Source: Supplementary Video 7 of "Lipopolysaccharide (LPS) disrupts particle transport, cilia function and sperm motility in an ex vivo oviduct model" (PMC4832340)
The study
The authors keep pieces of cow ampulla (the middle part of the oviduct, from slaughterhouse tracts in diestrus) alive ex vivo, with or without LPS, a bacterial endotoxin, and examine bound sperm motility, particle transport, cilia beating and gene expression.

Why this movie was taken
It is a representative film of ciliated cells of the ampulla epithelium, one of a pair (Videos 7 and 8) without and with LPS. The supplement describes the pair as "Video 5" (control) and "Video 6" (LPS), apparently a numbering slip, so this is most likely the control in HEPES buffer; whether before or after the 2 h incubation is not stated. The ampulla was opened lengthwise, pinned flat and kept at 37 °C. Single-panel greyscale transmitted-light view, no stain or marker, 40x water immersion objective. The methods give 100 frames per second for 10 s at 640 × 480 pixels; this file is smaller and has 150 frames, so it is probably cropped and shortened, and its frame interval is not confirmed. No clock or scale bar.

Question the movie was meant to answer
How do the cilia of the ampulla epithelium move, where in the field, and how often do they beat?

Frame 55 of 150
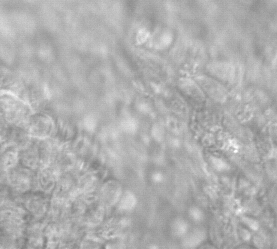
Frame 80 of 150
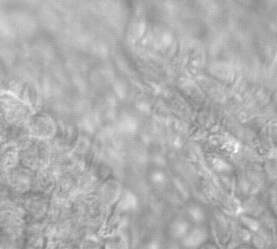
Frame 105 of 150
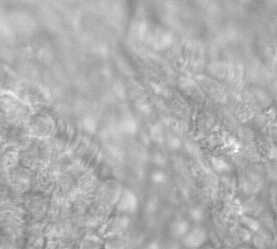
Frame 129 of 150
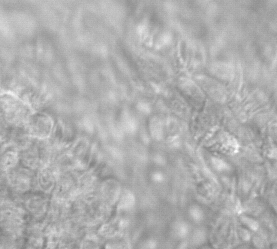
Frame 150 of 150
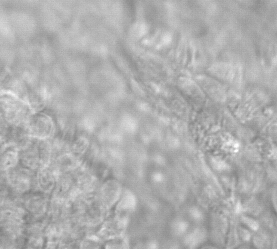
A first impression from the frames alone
One tuft in the probable control repeats at about the rate that dominates the paired, probably LPS film. The notes measured a repeat of about 3.5 frames in this tuft, or about 0.29 cycles per frame, against about 5.8 frames for most of the field. The paired Video 8 was measured at about 0.29 cycles per frame over most of its field. Two readings follow. Some ampulla cells may already beat this fast without LPS, so treatment might recruit more cells into an existing fast state. Or the 3.5-frame value may be a second harmonic of a roughly 7-frame beat, since cilia cross some positions twice per cycle. The same artefact could then inflate the Video 8 value (0.29 would become about 0.145) and remove the apparent LPS effect. Both readings are inference, and both matter for the comparison.

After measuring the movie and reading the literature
Fast cilia tuft in control is genuinely fast
In the probable control film of cow oviduct, 2 of 40 patches of cilia, including the one flagged, repeat about 1.6 times faster than the typical patch, and indirect tests show that this is very probably one full beat and not a slower beat counted twice.

First, what could not be done: no single cilium was traced (3.5 samples per beat, overlapping shafts), and neither file's frame rate could be confirmed. The case against double counting is therefore indirect.

A tuft on the facing fold of the probable control film does beat faster than its surroundings. Near x 243, y 107 it alternates between a fan of shafts and a cluster of dots about every 3.5 frames, at 0.283-0.295 cycles per frame through the film. Of 40 patches of near-constant frequency, 2 reach 0.255 or more; the median is 0.184.

Is it a 7-frame beat counted twice? Then the tuft should look different half a true cycle apart. Its pattern correlates positively at odd multiples of 3.48 frames (0.23, 0.20), as at even ones, whereas 4 of 4 slow tufts examined at half their true period become anti-correlated. Odd and even cycles, averaged separately, differ little (z 1.3-1.7), against z 9-22 in 5 of 5 slow tufts deliberately folded on their second harmonic. Against this reading stands a slight half-frequency excess (1.47x) and p values of 0.045-0.115 depending on the crop. Adding a half-frequency component of 5% power raises z to 3.4-5.3, so any real one is probably smaller. Slower neighbours could cause it; that is inference.

The same test was run on every fast patch in Videos 1, 2, 7 and 8. It is positive at p<0.05 in 4 of 57, about chance, but 2 are clear outliers (Video 8, z 4.4; Video 2, z 5.0), each below the effect of a 5% injection. In Video 8, 27 of 28 fast patches show no odd/even difference. Double counting therefore does not explain that film's higher rate, although alternations under 10% would be missed in some patches only below 5-10% power.

Recruitment into a fast state is undecided. One-component fits are preferred in 4 of 4 films, with few patches. Video 8 is displaced as a whole, but Video 2 (LPS) keeps slow patches and adds fast ones (22 of 44, against 5 of 26 in control Video 1). One film per condition in each pair, of unknown matching, cannot show an LPS effect.

The paper already implies fast control cells: the control-after curve in Fig. 4B extends beyond 30 Hz. At 100 fps, Video 7 and 8 medians would be 17.3 and 29.3 Hz, a wider gap than the reported 20.1 and 23.1. Stable patches of differing frequency are published for zebrafish.

Verdict: real, very probably a true beat, and ordinary. Why this tuft is faster is untested.

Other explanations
1. Second harmonic of a 7-frame beat. For: slight half-frequency excess in the flagged tuft. Against: odd-lag correlations, odd/even fold far below the z 9-22 of genuine harmonics, folded pictures repeat each half of a 7-frame cycle. About 4%. As an account of Video 8's rate: 27 of 28 fast patches show no odd/even difference; one does at z 4.4. About 2% for the field.
2. Aliased faster beat (0.71 cycles/frame, 71 Hz at 100 fps). No direct test possible; implausible for oviduct (untreated mouse animals 16.8-31.9 Hz). About 2%.
3. LPS recruits cells into a pre-existing discrete fast state. Against: a single-component fit is best by BIC in 4 of 4 films (but 26-44 patches each, low power), and Video 8 is broadly displaced (5th percentile 0.217 above Video 7's median 0.184). For: Video 2 (LPS) keeps slow patches like Video 1's and adds a fast side (22 of 44 versus 5 of 26), with one-component preferred over two by only 1.5 BIC units. Undecided; about 15%.
4. Different file frame rates, animals or regions explain the Video 7-8 gap. Cannot be tested; does not affect the contrast within Video 7.

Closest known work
Nearest: PMC9940908 (opened, passages), zebrafish nose and brain: beat frequency differs across the epithelium in stable patches, a cell's cilia sharing a frequency. Same: pixel-FFT patches. Differs: species and tissue, no LPS. What is left as new is only the bovine ampulla example and a harmonic check of these films.
PMC4832340 (source, opened): same tissue; spread shown as fitted curves, no frequency map or harmonic check found.
PMC4538602 (opened, passages): pixel-wise CBF mapping in mouse oviduct; took 25-30 Hz as noise on the expectation that CBF stays below 25 Hz.
PMC2887877 (opened, passages): mouse oviduct 23.3±3.8 Hz, range 16.8-31.9 Hz between animals.
PMC6659645 (opened, passages): bovine ampulla, natural inflammation lowers mean CBF and raises its coefficient of variation.
PMC5651912 (abstract only): LPS raises airway CBF through TRPV4.
PMC3607980 (opened, keyword search only, no match) and PMC3555703 (opened, passages): CBF methods; the second reports underestimation by photodiode, not doubling in the passages read.

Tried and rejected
Brightened frame sheet saturated and was unusable. First took the tuft to be the one near x 180, y 58; that one beats at 0.21 and is not the one described. Video 3 too slow and coarse. My earlier claim of a simple whole-field shift under LPS was narrowed after patch counts in Videos 1 and 2. The apparent second harmonic folded to 0.41-0.43 is compatible with a true 0.29 beat but does not by itself exclude a 0.145 one (its fourth harmonic would fall there too). File frame-rate headers were not accessible.

